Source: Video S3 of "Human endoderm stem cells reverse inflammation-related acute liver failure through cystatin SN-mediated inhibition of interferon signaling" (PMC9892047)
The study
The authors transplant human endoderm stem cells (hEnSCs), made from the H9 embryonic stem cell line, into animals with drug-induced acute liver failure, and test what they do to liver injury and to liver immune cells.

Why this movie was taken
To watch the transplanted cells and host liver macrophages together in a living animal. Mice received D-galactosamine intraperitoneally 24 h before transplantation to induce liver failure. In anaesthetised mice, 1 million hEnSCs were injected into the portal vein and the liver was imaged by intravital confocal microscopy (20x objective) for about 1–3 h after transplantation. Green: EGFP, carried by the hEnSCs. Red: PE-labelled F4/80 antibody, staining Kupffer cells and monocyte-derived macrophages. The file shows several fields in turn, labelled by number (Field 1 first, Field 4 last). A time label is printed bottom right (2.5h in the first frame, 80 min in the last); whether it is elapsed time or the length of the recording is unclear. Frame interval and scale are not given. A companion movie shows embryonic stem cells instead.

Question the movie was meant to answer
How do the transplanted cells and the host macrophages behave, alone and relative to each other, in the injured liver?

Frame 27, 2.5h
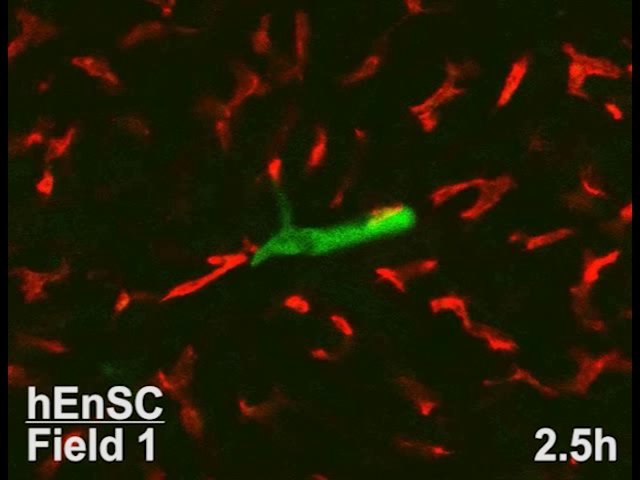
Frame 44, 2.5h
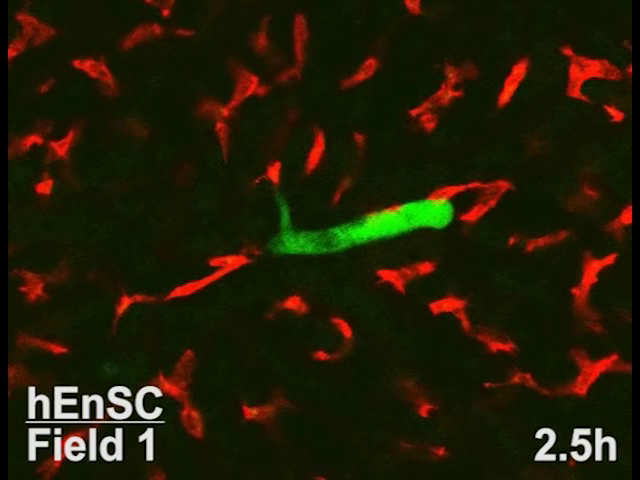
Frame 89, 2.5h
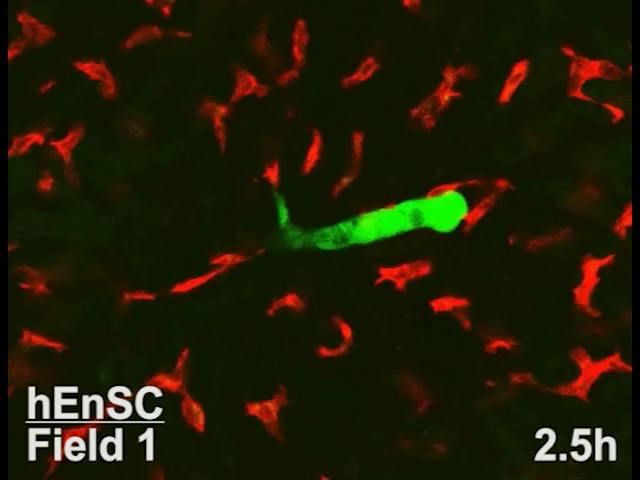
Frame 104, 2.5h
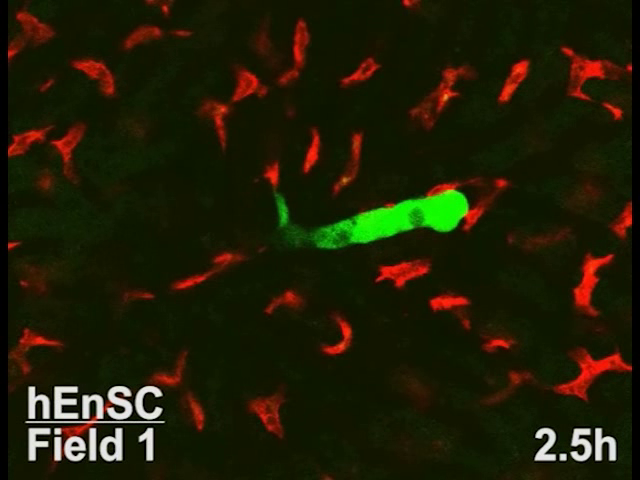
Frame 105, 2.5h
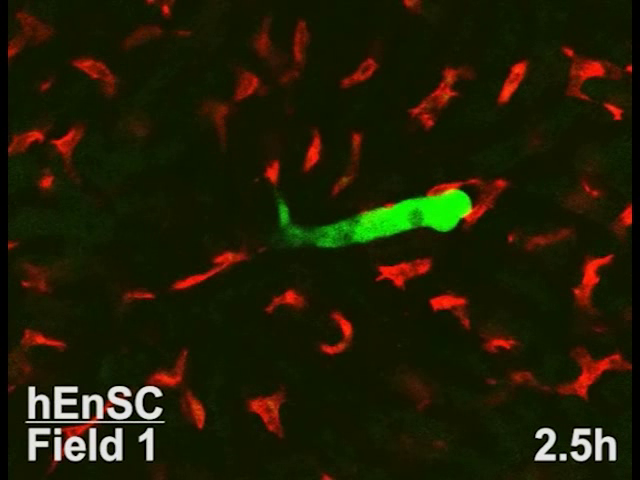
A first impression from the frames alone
The EGFP brightness step stays nearly fixed in the tissue while the graft front advances past it. The notes read the step as a possible border between cells in file. By eye on the contact sheets, against stationary macrophages, the tip moves forward by more than one graft width between frames 27 and 65, yet the step stays put or shifts slightly rearward. The bright segment therefore lengthens to about twice its starting extent instead of being carried forward. An F4/80 patch lies at this step throughout, and around frame 65 it shows on both edges of the graft, like a partial collar. Material may be streaming through a fixed constriction or macrophage collar into the front. A moving cell-cell border predicts that the step would travel. The main alternative is a vessel that tilts into the optical plane at this point, which would also fix the step in the tissue.

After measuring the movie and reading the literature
Fixed brightness step is probably a depth effect
In one column of transplanted human cells that slid along a mouse liver vessel, the boundary between its dim and bright halves seemed to stay put, but it faded, re-formed and jumped at both sudden changes of the imaged plane, so it probably reflects how deep the column lies rather than a macrophage squeezing it.

What is missing comes first. No z-stack or membrane label is available, and no abrupt plane change falls inside the claimed window, so the cause below is inferred. Everything rests on one graft in one field.

Field 1 shows human endoderm stem cells lodged as a long green column in a liver vessel, dim behind and bright in front. The first reader saw the front advance while the dim-to-bright boundary stayed put, and suggested material streaming through a constriction or macrophage collar.

The geometry holds. After registration on surrounding macrophages, the tip moves forward 53 pixels between frames 27 and 65, over two graft widths, while the boundary's net shift is 7.6 pixels backward. Marks on both sides of it move forward, so the early boundary is not attached to the bright material.

But it is not one lasting boundary. It is sharp at first, a broad ramp in frames 43-55, then re-forms as the tip stalls. The two-sided red signal appears only from about frame 56, after roughly 49 of the 53 pixels, and largely fades by frame 85. It cannot have driven the movement, and no robust narrowing accompanies it.

The best clue comes from two abrupt changes in the surrounding image, at frames 105 and 143. Both coincide with the two largest boundary movements among 143 frame pairs with a sharp boundary: 5.1 and 5.8 pixels against a median of 0.33, while a dark spot inside the graft stays fixed. At frame 105 the macrophage image and the graft profile both return toward earlier frames, strongly; at 143 the return is weak. Rear and middle of the graft change brightness in opposite directions. The boundary is therefore sensitive to the imaged plane, and a vessel lying obliquely would explain a near-fixed step.

Evidence against must be weighed. The boundary dissolves and re-forms in frames 41-63 while the surroundings change only gradually. At 105 the tip also moves 3 pixels. Whether the movie is a projection of the 6-micrometre stack is not stated. A cell border remains possible for the later step, which advances and stops with the graft; the one Field 4 chain measured shows static steps between rounded units. I lower the depth reading to about 55%.

The hESC movie holds only short grafts and is no test. The paper describes contact and engulfment; Fig. 4b shows Field 2, not this graft. Mechanical trapping of oversized cells in sinusoids is known (PMC2364062). What remains is one sliding cell column and one late, transient partial collar, cause open. The fixed step itself is most likely optical, so I score it low.

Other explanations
A. Border between a bright and a dim cell (about 25%). For: the re-formed step moves 103 to 111.5 px in frames 59-65 and stops as the tip stops; static steps between rounded units occur in the one Field 4 chain measured. Against: in frames 33-65 the front dark spot moved +21.5 px but the step -5.8 px, so the early step is not carried with the bright material; a border should not vanish in frames 43-55. Early and late steps could be different objects.

B. Material passing a macrophage collar or tissue-fixed constriction (about 12%). For: front dark spot to tip stays 43-47.5 px in frames 33-65 while step to front dark spot grows 33 to 60 px and rear dark spot to step shrinks 44 to 22 px, so material seems to cross the line (arithmetic on); red lies at the step at both ends of the window. Against: a depth boundary predicts the same balance; the collar comes after about 49 of 53 px; no robust waist; no spot was followed across; a constriction alone does not raise EGFP.

C. PE bleed-through, colour encoding or clipping alone (about 8%). Other macrophages are nearly absent from green apart from encoding outlines, so bleed-through alone cannot make the step. Clipping exaggerates the plateau and the lengthening.

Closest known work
Nearest opened: PMC2364062 (passages), in vivo microscopy of cancer cells arresting in liver. C26 cells, larger than sinusoids, are mechanically trapped at sinusoid entrances and flatten against the wall. Same: oversized cells lodged in sinusoids. Different: tumour cells, no sliding column, brightness step or macrophage collar in the passages read.
PMC9072532 (passages): MCF-7 cells under pressure in capillary-sized channels over hours, droplet-like then adhesive. Different: single cells in vitro.
PMC6998265 (passages): intravital imaging of human cord-blood MSCs in mouse liver with neutrophils and engulfing stellate cells. Different: host cell type; no sliding column or step in the passages read.
PMC7527534, PMC7782506, PMC5048169: not opened, titles and abstract openings only.
Six searches were run and four were left unused. None returned a report of a tissue-fixed fluorescence step in a sliding intravascular graft. What is left as new is small: one example of a sliding hEnSC column and one late, transient two-sided F4/80 signal, neither shown to be a biological mechanism.

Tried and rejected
- Lateral drift as the cause of the tip advance: rejected; shifts within about 3 px against 53 px.
- Lateral shift of the graft as the cause of the step jumps: rejected; front dark spot fixed at 169 px across both, although the tip moves 3 px at 105.
- Bleed-through as the step: rejected.
- Stable constriction: two width measures disagree, no robust waist.
- Collar driving the motion: rejected by timing.
- Abrupt plane change within frames 27-65: looked for and not found; this goes against my reading.
- Max-gradient step finder jumped between features in frames 39-55; replaced by a sigmoid fit, itself poorly constrained in frames 43-55.
- S4 and S2 as controls: no comparable graft.
Correction to my first version: it miscounted the searches (six were run) and left Fig. 4's lower half and Fig. S2 unopened.

